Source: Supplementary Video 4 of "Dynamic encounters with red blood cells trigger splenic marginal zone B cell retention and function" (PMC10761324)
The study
The authors use intravital two-photon microscopy and mouse genetics to ask how MZ B cells, which sit in a blood-exposed part of the spleen, sense blood.

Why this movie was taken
It images the spleen of a living Cd19-/- mouse (no MZ B cells of its own) reconstituted with Ub-GFP B cells. Green: GFP+ B cells; the authors regard those beside clusters of blue cells as MZ B cells, and very bright green cells away from them as most likely plasma cells. Blue: transferred CTV-labelled naive B cells, marking follicles. Red: PKH26-labelled red blood cells, only about 2% of all RBCs. Yellow lines: tracks, of MZ B cells according to the caption; yellow patches can also be green-red overlap. Blue arrowheads are added annotations. Projection of a 21 µm stack; 28-min time-lapse, one stack every 20-35 s; clock in min:s. The sequence is replayed as an enlarged view with tracks. Scale bar 50 µm.

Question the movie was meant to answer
How do MZ B cells and RBCs behave and move relative to each other in this region?

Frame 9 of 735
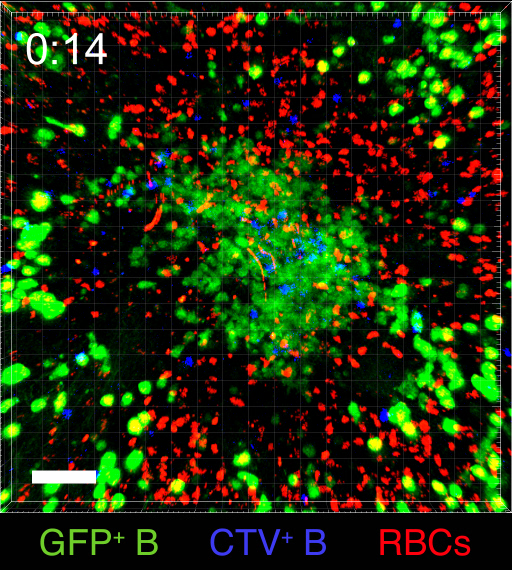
The living spleen here is letting blood percolate past a B cell-rich region. In the spleen generally, terminal arterioles open into the marginal zone and red pulp, so red cells leave closed vessels and filter between resident cells before re-entering venous sinuses. From other work, MZ B cells hold position there against flow through integrins and S1P receptor signalling, and shuttle into follicles to deliver antigen. The experiment asks how these cells move while red cells stream past.

Densely packed, dimmer GFP+ B cells form a central mass with CTV+ naive B cells scattered through it, identifying follicular territory; GFP+ cells in and beside it are the candidate MZ B cells, though one frame cannot separate them from follicular cells. Much brighter, rounder GFP+ cells lie farther out, most likely plasma cells in red pulp. PKH26+ red cells are plentiful around the mass; as only about 2% are labelled, the apparently empty spaces may hold many more. A few thin, curved red-cell streaks cross the mass, probably fast flow in small vessels smeared during scanning, whereas compact red cells outside suggest slower passage. Signal overlap in this projection does not prove contact, and migration cannot be judged yet.

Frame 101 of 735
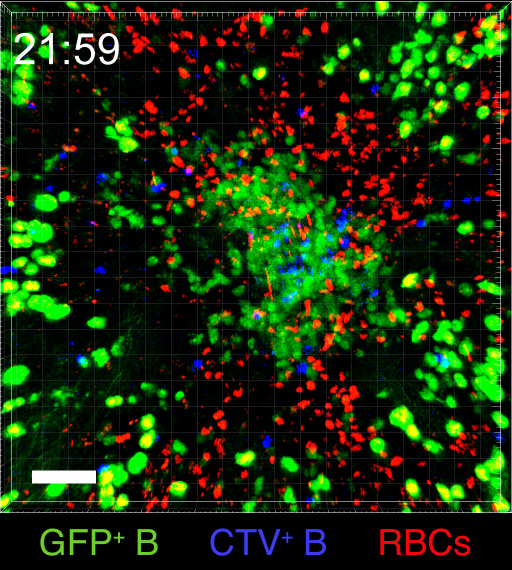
The red cells keep exchanging while much of the B cell framework stays put, as expected of an open circulation that filters blood through a resident population. PKH26+ cells take up new arrangements each time. Between scans 28 s apart, only about a third of the PKH26+ area outside the bright cells is still occupied, against about four fifths of the area of bright GFP+ cells. Fewer labelled cells also come into view: roughly 330 at the start, about 260 by 8 min and 235 by 21 min, without dimming, so local flow or imaged depth has probably shifted. Short red-cell streaks recur in the same part of the dense mass and at its left arm, supporting persistent vessels there.

Many very bright GFP+ cells outside, probably plasma cells, shift by only about 3 µm overall in 22 min. An elongated bright cell on the opposite side instead creeps toward a bright neighbour from the start, meets it by about 11-13 min, and draws in its trailing process at 15-19 min, showing that not all are sessile. The dimmer GFP+ cells remodel the mass's edge, its left arm becoming sparse, while a CTV+ core remains. This fits B cell migration, though slight changes in imaged depth could contribute. MZ B cell direction remains unresolved without tracks.

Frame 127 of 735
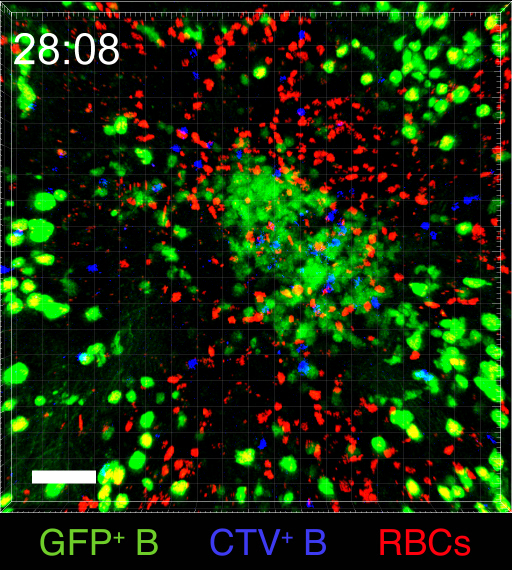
The follicle-associated B cells go on rearranging while blood passes through on a much faster timescale, and the two populations do not appear to move together. Dimmer GFP+ cells thin out progressively along the left and lower-left flanks, leaving two denser lobes by 28 min. Active crawling probably contributes, since the bright cells farther out, probably plasma cells, largely hold position and so argue against wholesale drift. The lower tip's retreat comes only in the last few minutes and could partly be a depth change.

PKH26+ cells overlapping the upper lobe become sparser, yet remain plentiful along its outer border. A file of them beside the right flank at about 27 min has dispersed a minute later, so local pooling there is transient. Parallel streaks return inside the mass at 24-26 min, strengthening the case for a fast-flowing vessel, perhaps an arteriolar branch. CTV+ cells persist at the core but change arrangement. Without tracks, neither MZ B cell direction nor contact with red cells is established.

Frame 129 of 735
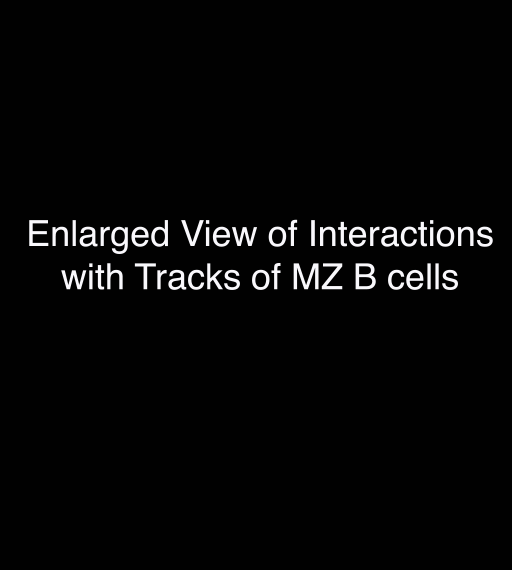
No new biology is visible here: the 28-min recording has ended and a title card introduces an enlarged replay of the same cells, so what follows is a second look rather than later time. The spleen was last seen with dimmer GFP+ B cells lying singly along the follicle's left flank, several irregular or elongated, near a few CTV+ cells and among PKH26+ red cells. Such separated cells could be followed individually, unlike those packed in the mass, and their uneven shapes would suit crawling lymphocytes, though shape alone does not show movement.

Tracks can test whether MZ B cells crawl along their own paths or are carried with the blood: slow, turning paths would favour active migration, while parallel displacement would suggest flow or tissue drift. "Interactions" is the authors' term; brief proximity in a 21 µm projection would not by itself show that a B cell senses or binds a red cell.

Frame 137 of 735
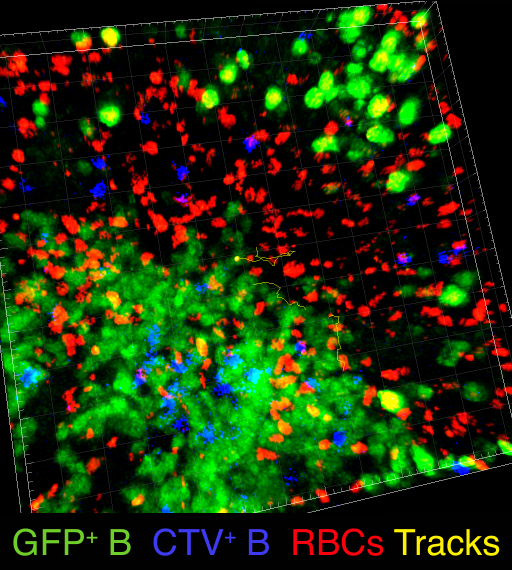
The tracks give the first direct sign that candidate MZ B cells crawl along the follicle's border, where the GFP+ mass meets space rich in PKH26+ red cells. The three drawn paths are kinked and each spans only a few cell diameters. They point in different directions, and one seems to double back on itself. Carriage by blood or uniform tissue drift would give smoother, more parallel paths, so active, locally guided migration is the better explanation, though some jitter could come from tracking error.

These paths appear to summarise movement over time, and only one carries a position marker, so a single frame cannot show which way each cell travels. Around them, PKH26+ cells lie close to GFP+ cells at this margin, and a file of them crosses the CTV+ follicular side, perhaps in a vessel. Red cells therefore lie within reach of crawling B cells, but contact remains unproven. Far-out bright cells, probably plasma cells, again cluster away from the follicle.

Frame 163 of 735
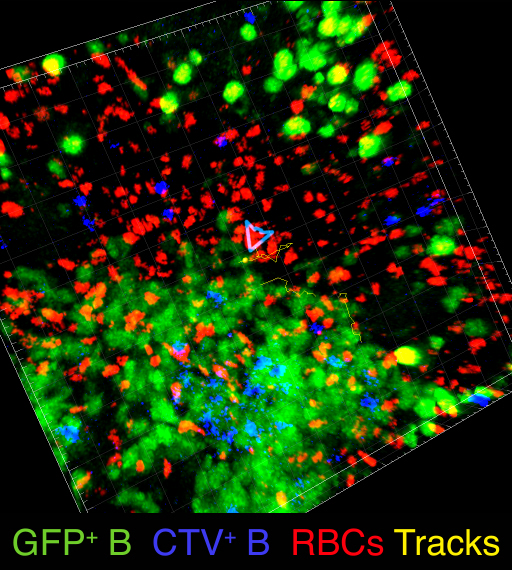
The red cells turn over far faster than the resident B cells move. The recording first holds at one moment while the view is rotated, so real change comes only at the end, when the sequence resumes, probably by one or a few scans. In that short step, PKH26+ cells are reshuffled almost everywhere, as expected of open percolation, while the far-out GFP+ cells, probably plasma cells, keep their places and only slightly change shape.

The arrowed candidate MZ B cell's position marker began at its track's follicle-side end and has now edged inward along it. This suggests the cell sets out from the follicle border toward red cell-rich space, though so small a step could be tracking jitter.

CTV+ cells in the outer zone lose their PKH26 overlap, which fits passing red cells. Several bright GFP+ cells instead keep theirs as red cells exchange; retained red cells or signal bleed-through could explain this, so overlap alone is weak evidence of contact.

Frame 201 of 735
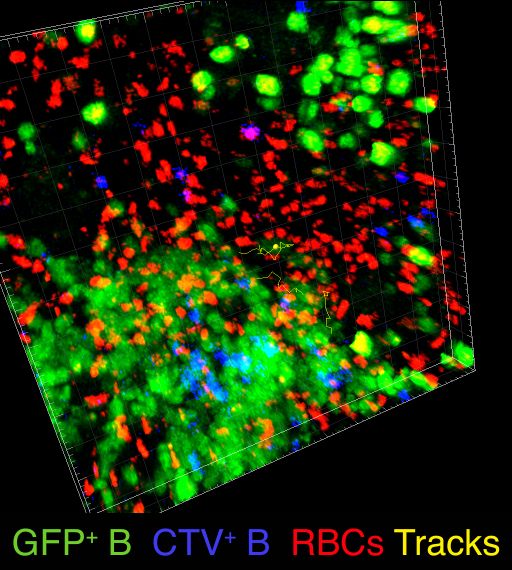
The tracked candidate MZ B cell keeps crawling out of the follicle's edge into red cell-rich space, which supports the earlier hint of outward movement over tracking jitter. Its position marker, first near the follicle-side end of the path, advances over successive scans to roughly two-thirds of the way along, with little progress midway. A dim GFP+ cell body now lies under the marker, surrounded by PKH26+ cells. Those neighbours are replaced between scans while the B cell advances only a cell diameter or two, so it is probably gripping and pulling on local tissue, perhaps through integrins, rather than being carried by blood.

The far-out bright cells, probably plasma cells, hold their arrangement apart from the changing view angle. One CTV+ cell in the outer zone keeps PKH26 signal beside or over it throughout, so my earlier statement that these cells lose overlap was too general. A retained red cell, a nearby phagocyte or dye transfer could explain this.

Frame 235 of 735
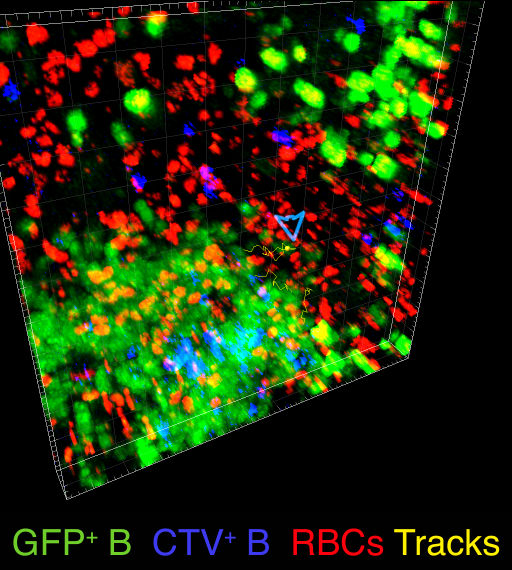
The tracked candidate MZ B cell continues its slow outward crawl while several sets of red cells come and go around it. Its marker now lies near the outer end of the drawn path, so the net movement still leads from the follicle's edge into red cell-rich space. It has covered about 26 µm since the replay began, at roughly 10 µm/min, while the outer bright cells hold their places. Another dim, elongated GFP+ cell comes into view just outside the upper-left border of the follicle; it may have crawled out of the mass or entered the imaged depth.

Red cell encounters look brief. A large PKH26+ clump meets a paired GFP+ cell on the outer left side and is gone by the next scan, while the pair stays. One lone CTV+ cell gains a PKH26+ neighbour and then largely loses it. The CTV+ cell I said kept PKH26 signal has now lost most of it, so stable dye transfer is unlikely there. Persistent signal in the round bright GFP+ cell, probably a plasma cell, still needs another explanation. The elongated PKH26+ shapes in the follicle's lower left are not evidence of flow: GFP+ cells along the same edge are drawn out in the same direction by the tilted view.

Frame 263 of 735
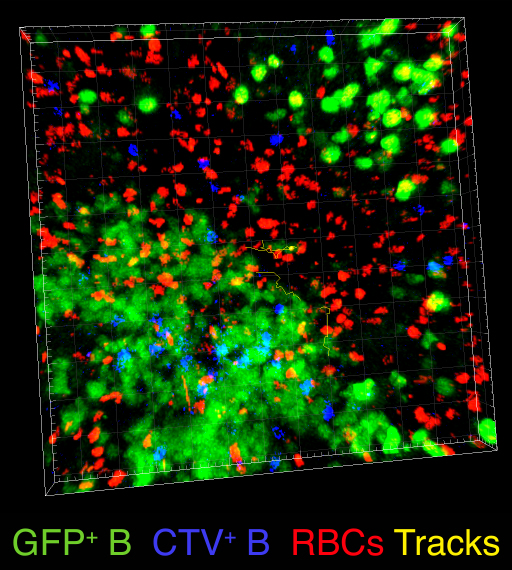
The tracked candidate MZ B cell has largely paused just outside the follicle while red cells keep turning over around it. Its marker stays near the outer end of the path, over a dim GFP+ body. Such stop-and-go behaviour suits a crawling cell that can hold its place against flow, although the reason for the pause is unknown.

Near the outer bright cells, probably plasma cells, one CTV+ cell is successively flanked by PKH26+ clumps, trailed by a short file of them, then left clear. This again suggests passing encounters rather than stable binding.

The near face-on view also makes the tracked cell's path look straighter, so much of the kinking I cited as evidence for crawling probably lay in depth, where localisation is poorer; its slow pace and the differing track directions remain better evidence. Less PKH26 overlap with the follicle likewise partly reflects viewing angle, not red cells leaving. A thin streak inside it still fits fast vascular flow.

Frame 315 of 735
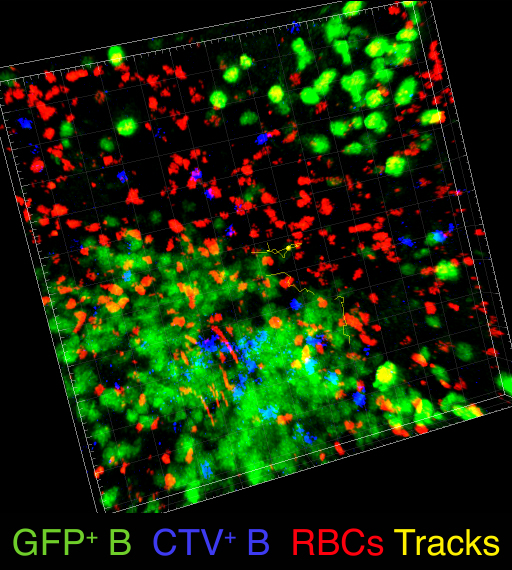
The tracked candidate MZ B cell ends its pause just outside the follicle and begins to turn back, while blood keeps percolating past it. Its marker edges on to the very tip of the path at about 8 min on the first showing's clock, then slips back about 7 µm, half to one cell diameter, by about 9 min. That is several times the wobble seen while the cell was paused, and it continues over successive scans, so it is probably a real reversal. The dim GFP+ body is now hard to make out among PKH26+ cells, perhaps because it lies at another depth, so the movement rests mainly on the track.

Red cell passage is uneven. A PKH26+ clump stays beside one bright cell at the inner edge of the outer cluster, probably a plasma cell, over several scans and then leaves; this could be one slowed red cell or successive arrivals. Another bright outer cell largely loses its PKH26 overlap, while one near the follicle's lower right gains it. Bleed-through alone therefore cannot explain all the overlap I noted earlier; passing or transiently held red cells fit better. Inside the follicle, several parallel streaks reappear beside the CTV+ core, consistent with fast flow in small vessels, whereas compact red cells outside suggest slower transit.

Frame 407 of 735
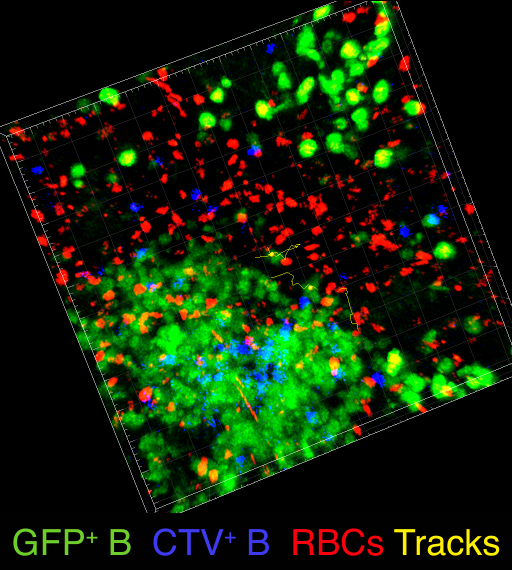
The tracked candidate MZ B cell continues back toward the follicle. Its marker holds near two-thirds of the way out for several scans, then retreats to about two-fifths, some 18 µm back from its farthest point, over an elongated GFP+ body that is now easier to see. This reversal supports the doubling-back I first suspected from the path and suggests that the cell may be patrolling the border rather than leaving the follicle. Passive carriage explains this poorly, since nearby bright cells keep their arrangement and PKH26+ cells keep being replaced. From other work, MZ B cells shuttle between marginal zone and follicle, needing CXCR5 and its ligand CXCL13 to enter and S1P signals to leave [PMC5741619]; this cell has not yet entered the follicle.

A second candidate now carries a marker at the tip of the follicle's right lobe, first seen at about 9:42 on the first showing's clock. It hardly moves at first, then begins to edge along the border, about 6 µm by the end. The bright cell at the lower right, probably a plasma cell, keeps PKH26 overlap throughout, so a held or engulfed red cell, or bleed-through there, fits better than brief passage.

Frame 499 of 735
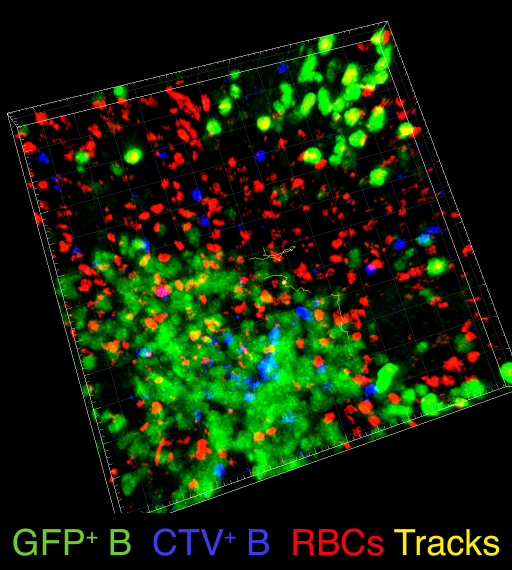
The first tracked MZ B cell candidate completes its return to the follicle's edge. Its marker hesitates, comes within a cell diameter of where it began, then disappears as the track ends, so the cell may have merged into the GFP+ mass or become untraceable; entry is not shown. The second candidate crawls from the tip of the right lobe along the border to beyond mid-path, about 14 µm in some 1.7 min, in small steps spread over most scans. For a time both cells move roughly the same way, but the outer bright cells hold their pattern and show only a few micrometres of drift over the whole recording, which favours active crawling over tissue drift.

Red cells come close to both. An arrowed PKH26+ cell lies over the first candidate's trailing side in one scan and is gone in the next. PKH26+ cells lie against the second for about three scans, either one slowed cell or successive arrivals. The bright lower-right cell, probably a plasma cell, loses its PKH26 overlap and elongates, so my suggestion of bleed-through or an engulfed red cell there now looks unlikely. One outer CTV+ cell similarly loses its red-cell neighbour, while another gains one, consistent with transient encounters.

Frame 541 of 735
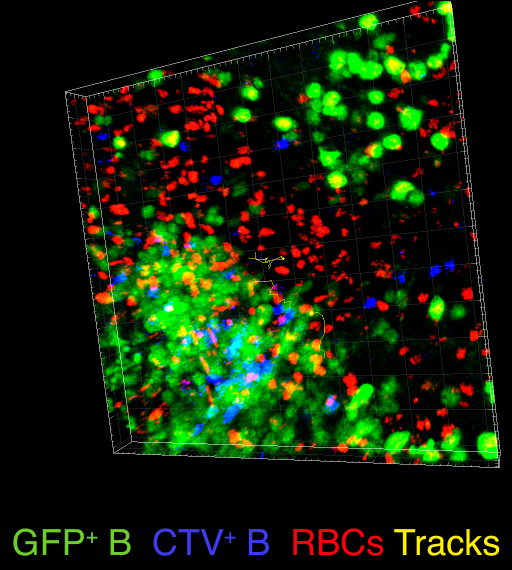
The border B cells keep crawling while red cells come and go around them. The arrowed second MZ B cell candidate, with PKH26+ cells close beside it, rounds the bend in its path and nears the far end before its marker disappears at about 13 min on the first showing's clock. It has then covered about 26 µm in a little over 3 min, always along the border. The replay now runs faster, covering about 6 min here, so the gaps between views are longer. A third candidate begins to be tracked late in the interval, at about 17.5 min, at the upper end of the path beside the right lobe, and has scarcely moved.

The elongated bright cell at the lower right, probably a plasma cell, regains PKH26 overlap over several scans, then loses it while holding its place. The CTV+ cell beside it also gains, loses and regains overlap. Repeated passing red cells, perhaps briefly slowed there, fit better than lasting uptake or bleed-through, though projection could mimic contact.

Aligned red-cell streaks reappear in the CTV+ core over successive scans, reinforcing the idea of a small vessel there. The rotating view explains much of the follicle's apparent narrowing, but its dim GFP+ area also shrank by about a tenth over these minutes in the face-on first showing.

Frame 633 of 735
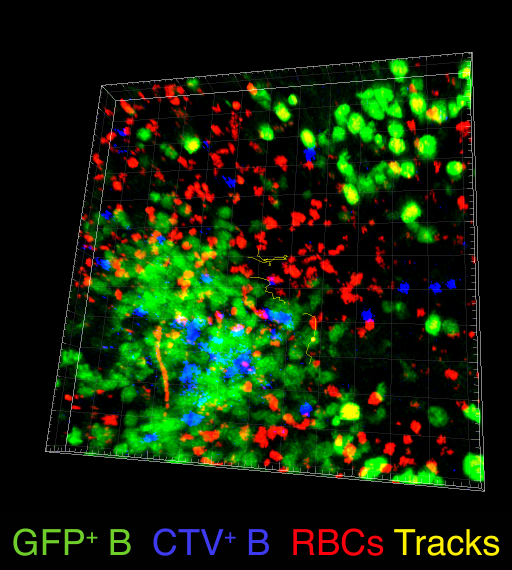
The third MZ B cell candidate now crawls along the follicle's right flank, keeping to the border while blood passes beside it. Its marker, first near the track's upper end, ends about halfway along, one to two cell diameters away. It advances only about 6 µm over the first minute or so, then about 10 µm in roughly 30 s, so the movement is stop-and-go. Entry into the follicle is not shown.

PKH26+ cells crowd the adjoining space, form a curved cluster just beyond the border late in the interval, then disperse by the end, suggesting brief local slowing. A long, curved streak crosses the follicle's left side in the last view, probably red cells in a fast-flowing small vessel.

The outer bright cells, probably plasma cells, largely keep their pattern, and one keeps the same CTV+ neighbour. Several also retain PKH26 overlap across exchanges; held red-cell material or bleed-through therefore remains possible for them. The lower-right cell rounds up and again overlaps PKH26, supporting repeated encounters there without proving contact.

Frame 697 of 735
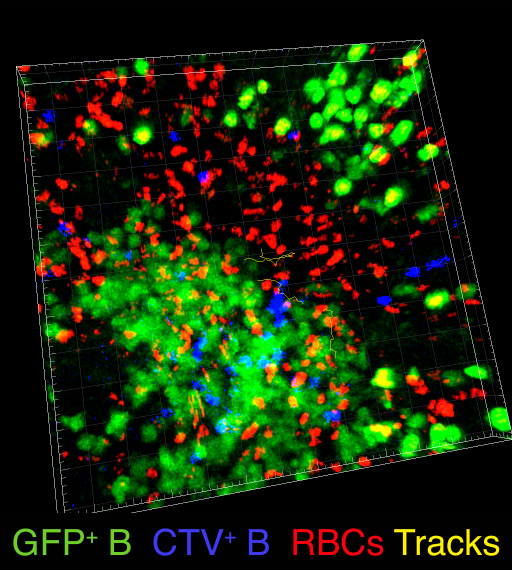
The third MZ B cell candidate crawls on down the follicle's right flank, about 8 µm more in under a minute, to near the lower end of its path, where its track ends just before 21 min on the first showing's clock. A small GFP+ body lies at its marker, and the arrow singles it out. A PKH26+ cell overlaps it in one scan, and PKH26+ cells lie against or over it in the next two, so red cells meet it more than once or one lingers; projection allows either, or no contact at all.

Two scans are held here while the view turns, so unchanged red cells within them have not been captured. A CTV+ cell overlaps its bright neighbour, probably a plasma cell, in some views but only abuts it in others, so some gains and losses of overlap that I read as passing encounters may have been projection.

Once the track ends, the replay runs quickly through about two more minutes. PKH26+ cells are rearranged in every view, GFP+ cells and red cells crowd the third track, and the follicle looks broader as the view turns. These are the same slow B cell remodelling and fast blood exchange seen over a longer gap, not a sudden migration. Parallel red-cell streaks inside the follicle still fit fast vascular flow.

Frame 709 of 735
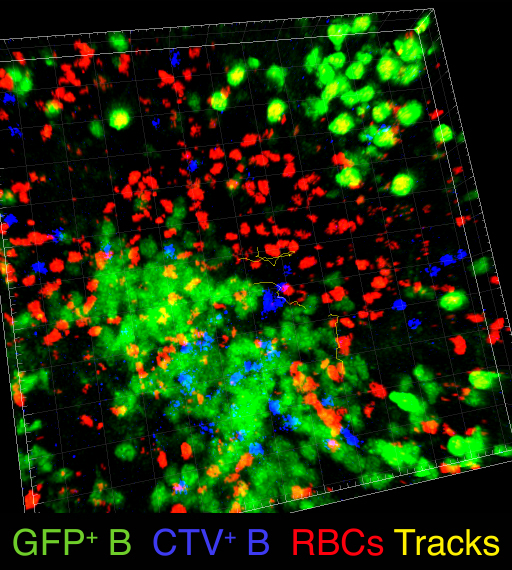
The B cell mass loosens along its upper and left edges while red cells keep exchanging, and a gap opens between two denser GFP+ lobes. This is the same edge remodelling as at about 23-27 min of the first showing, reached here as the replay runs quickly on toward its end, so it is not a second, independent event. Two or three dim GFP+ cells remain just outside the upper border, beside CTV+ cells, while the bright outer cells keep their pattern; this favours local crawling over wholesale drift, with some depth change possible.

A lone CTV+ cell farther out gains and loses PKH26 overlap more than once, then is clear, whereas a round bright cell, probably a plasma cell, keeps a PKH26+ centre throughout. Passing encounters fit the first; held material or bleed-through fits the second. Streaks recur in the core, and a dense file of red cells finally crosses the right lobe. All three tracks have ended, so these minutes say nothing about where the tracked cells went.

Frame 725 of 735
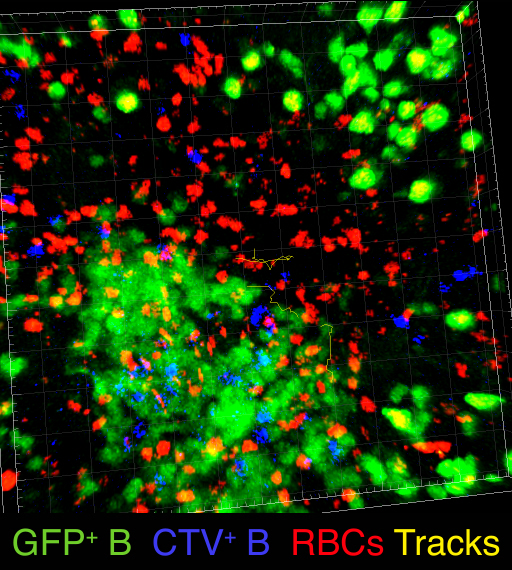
The red cells exchange over two quick scans, after which the tissue is held at a single moment while the view turns, so their unchanged positions do not mean they have been captured. The dense PKH26+ file crossing the right lobe disappears at the first scan and shorter groups lie beside the third track, so the file was passing blood rather than a lasting aggregate.

The elongated lower-right cell, probably a plasma cell, keeps its place and gains PKH26 overlap at the second scan, while the lone CTV+ cell nearby gains an abutting red cell. Both associations survive the modest change of angle, which makes chance projection somewhat less likely but proves neither binding nor duration. The GFP+ mass also changes at its right edge, with its lobes less sharply separated. Local crawling may contribute, but depth change could too. No track markers are visible, so MZ B cell direction remains unresolved.

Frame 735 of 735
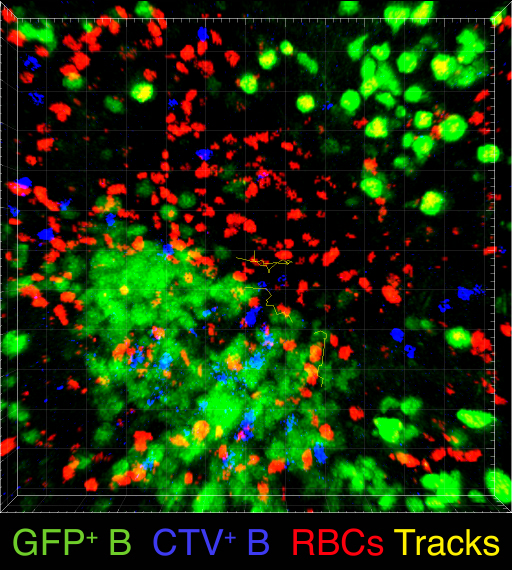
The red cells exchange once more when the sequence resumes, while the B cell populations stay where they are. The elongated lower-right cell, probably a plasma cell, loses its PKH26 overlap and becomes more compact, and the nearby CTV+ cell loses its abutting red cell. Both associations survived the turn to nearly face-on just before, so they ended with red cell exchange, not with viewing angle. Brief passage therefore fits better than stable binding or uptake. Several round bright cells farther out keep their PKH26 signal, so held material or bleed-through remains possible for them.

PKH26+ cells also largely clear from the follicle's upper lobe, while new ones lie along the third track and form a row below the lower-right cells, perhaps following a preferred flow path. Overall, the movie supports slow, stop-and-go crawling by a few candidate MZ B cells at the follicle's border, repeatedly exposed to fast-changing blood; it does not show direct contact or sensing.

